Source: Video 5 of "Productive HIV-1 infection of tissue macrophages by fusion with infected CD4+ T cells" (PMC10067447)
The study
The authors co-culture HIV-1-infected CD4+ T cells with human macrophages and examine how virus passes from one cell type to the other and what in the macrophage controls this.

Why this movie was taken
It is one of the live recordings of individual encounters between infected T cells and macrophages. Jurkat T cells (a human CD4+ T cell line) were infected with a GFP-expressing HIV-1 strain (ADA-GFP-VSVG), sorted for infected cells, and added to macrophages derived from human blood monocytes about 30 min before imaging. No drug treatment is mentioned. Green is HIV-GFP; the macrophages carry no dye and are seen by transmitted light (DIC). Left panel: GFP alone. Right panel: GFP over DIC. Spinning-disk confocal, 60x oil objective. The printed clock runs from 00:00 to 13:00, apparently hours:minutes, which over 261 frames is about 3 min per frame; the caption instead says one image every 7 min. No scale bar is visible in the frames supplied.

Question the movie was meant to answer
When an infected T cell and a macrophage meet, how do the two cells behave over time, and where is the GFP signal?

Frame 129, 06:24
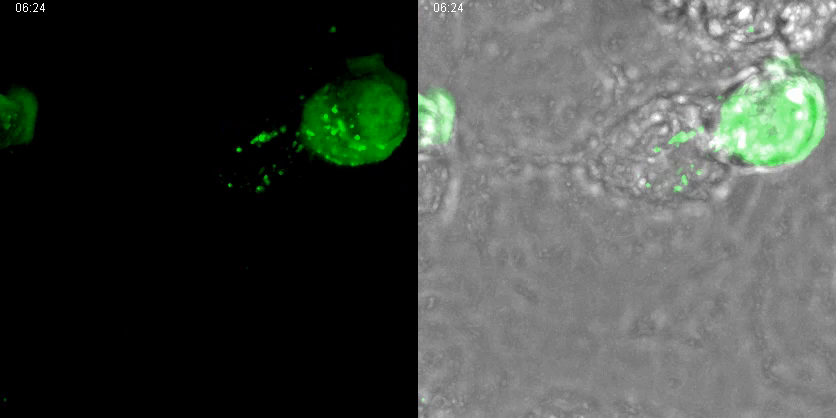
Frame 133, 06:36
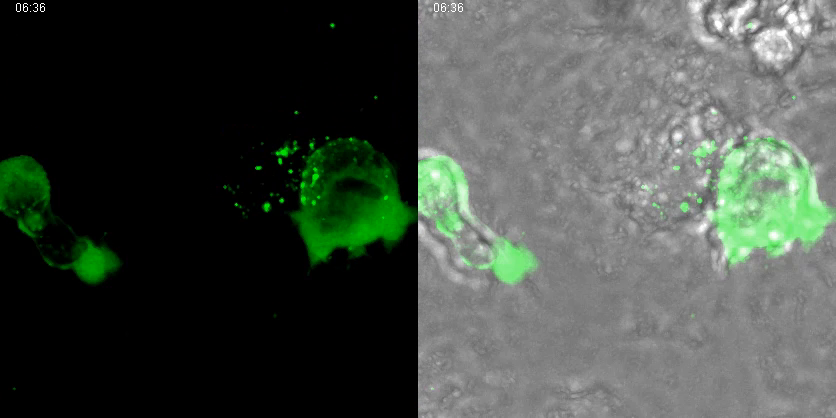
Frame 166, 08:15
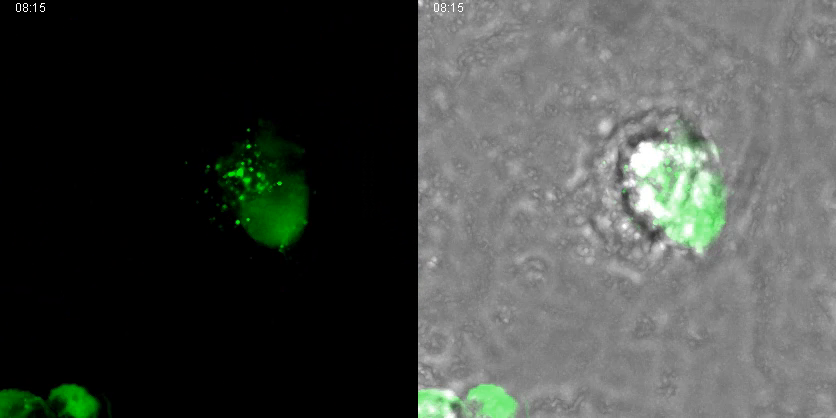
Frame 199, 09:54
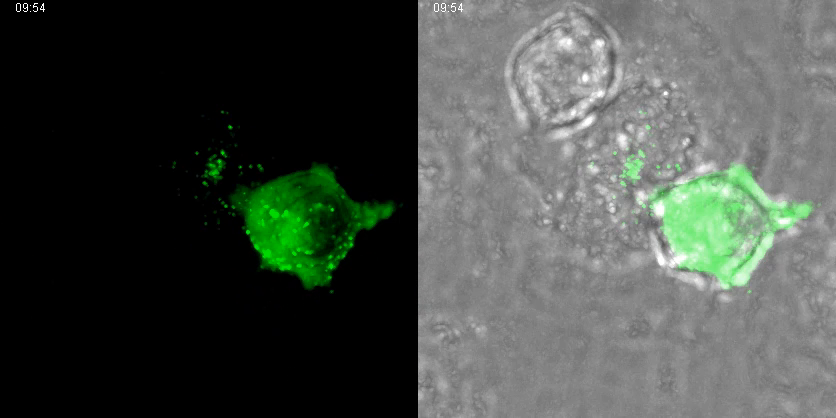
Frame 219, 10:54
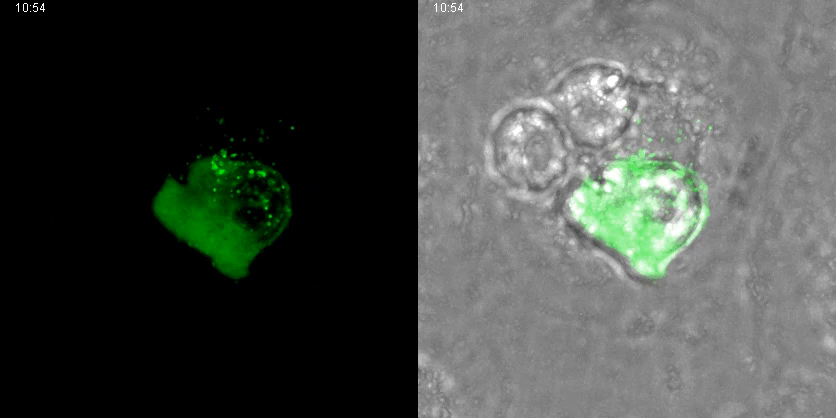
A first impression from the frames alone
Scattered rows of deposited puncta reorganise into one central cluster with outlying puncta. Seen: at 05:33-05:54 the deposits lie in two separated rows. A streak forms by 06:24 and loosens by 06:36. From about 08:30 there is one dominant cluster with satellites, and by 12:15-13:00 a compact cluster surrounded by small puncta lies over the granular centre of the well-spread macrophage. Known: macrophages can gather captured HIV in virus-containing compartments, and endosomes move inward on microtubules. Inference: the macrophage may be collecting the material centrally, by surface flow or by internal transport. Changes in macrophage shape alone could also bring the rows together.

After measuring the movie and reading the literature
Virus specks on one macrophage become one cluster
In the one macrophage filmed, green HIV specks left by an infected T cell change over several hours from two separate rows into one dense off-centre patch with outliers, but whether the specks truly move together or the outer ones partly fade could not be separated.

Two tests this claim needs could not be done: following single specks while the T cell covers them, and locating them in depth or relative to the nucleus. One that could be done, whether the specks end nearer the macrophage's centre, came out against it. Everything below concerns one macrophage in one movie.

When an infected T cell lingers on a macrophage without fusing, it leaves green specks behind. Between frames 105 and 125 these form two rows; from about frame 171 they form one dense patch with satellites. Their spread fell from 34 to 23.5 pixels. Two statistics that uniform stretching or shrinking cannot alter also changed: kurtosis from 6.2 to 12.0 and core fraction from 0.07 to 0.42. Thresholds and masking by the T cell do not explain this. Nine late half-hour blocks separate from six early ones in spread and kurtosis. So a change of pattern, beyond uniform change of cell shape, is seen.

How it arises is not settled. The patch lies about 0.4 radii off centre, early and late, and also against the authors' own outlines. Signal inside the patch rose by less than half of what was lost outside it, and over most windows from frame 120 it was flat while outer signal halved. Fading or bleaching of outer specks therefore competes with movement. Speck positions alone tighten less than brightness does. Much of the change falls in frames 159-176, when the T cell crawls across the macrophage, so folding or mechanical displacement is also possible.

The paper uses this event as its example of synapse-like transfer, reporting contact beyond 10 hours and a punctate signal. Fig. S6A prints six mirrored stills at 42-frame spacing, which supports the 3-minute clock. The patch can be seen there but is not described or measured. Figs 4 and 6 show no such step.

The nearest work I opened shows macrophages drawing HIV-like particles from scattered spots into a central compartment within hours through Siglec-1 and tubular endocytosis; dendritic cells do likewise. Another reports added particles mostly disappearing within hours. What remains new is only the view beside a living donor T cell.

My reading: gathering by the macrophage, active or passive, about 55% likely; virus-compartment transport specifically, about 35%. It is a new case of a known behaviour, of modest interest. Labelling nucleus, Siglec-1 and surface Env in 3D, at intervals short enough to track specks, would decide it.

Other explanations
Rivals overlap and need not sum to one. 1) Outer puncta fade, detach or bleach below threshold while a bright middle persists, with some new deposition near the contact. For: outer signal falls from 41k to 21k while inner stays flat. Against: spot number did not fall in clear frames (27 to 32), spot-only positions also tighten, and frames 183-200 have more inner signal (28k) than 112-119 (18k). About 0.25. 2) Non-uniform folding, surface flow or mechanical displacement as the T cell crosses at frames 159-176. For: the step falls there. Against: Rg was already falling, and the pattern persists. About 0.3; it would still be gathering, by a passive route. 3) Uniform contraction or spreading alone. Against: kurtosis and core fraction are unaffected by it, yet change. About 0.05. 4) Masking by the T cell. Against: mask-swap test. About 0.05. 5) Puncta stacked vertically in a projection: no z data, untested. 6) Puncta are GFP-bearing T-cell fragments, not virions: untested; the tag position of ADA-GFP is not given in the passages read.

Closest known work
Nearest: PMC5298340 (opened): live and fixed imaging of HIV Gag-EGFP VLPs in macrophages, scattered attachment then a central perinuclear VCC by 6 h, Siglec-1 dependent. Same: HIV-derived puncta in human macrophages going from scattered to one patch over hours. Differs: purified particles in bulk; centripetal movement shown there, not here. PMC11925468 (opened): VLPs in CD98/Siglec-1 tubules coalesce by 2-6 h; same differences. PMC3726685 (opened): VCC filling and fusion in productively infected macrophages; added Gag-iGFP particles mostly disappear within hours, which favours the fading rival. PMC2515344 (opened): dendritic cells gather captured HIV into one surface-accessible compartment that polarises to T-cell contacts, splits and re-forms; different cell and direction. PMC6867896 (opened): dotted Gag in mononucleated dendritic cells after infected-T-cell contact, VCCs by EM; fixed. PMC10065798 (search abstract only): traffic to a single compartment in dendritic cells. Left as new: only that the pattern is followed for hours beside a live donor T cell, in one macrophage.

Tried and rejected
Whole-field DIC registration gave nonsense shifts and was dropped. Three earlier segmentations crashed, lost the cluster or removed the merged clump through an area cap; their numbers are not used. Uniform scaling, threshold and T-cell masking were tested and do not explain the pattern change. Net centring tested, not found. Simple conservation of signal with inward movement tested: only partly holds, so my first probability of 0.75 was lowered to 0.55. Frame-level p values in a check treat frames as independent and were replaced by 10-frame blocks. Video 4 could not serve as a repeat. The macrophage nucleus could not be outlined in DIC.

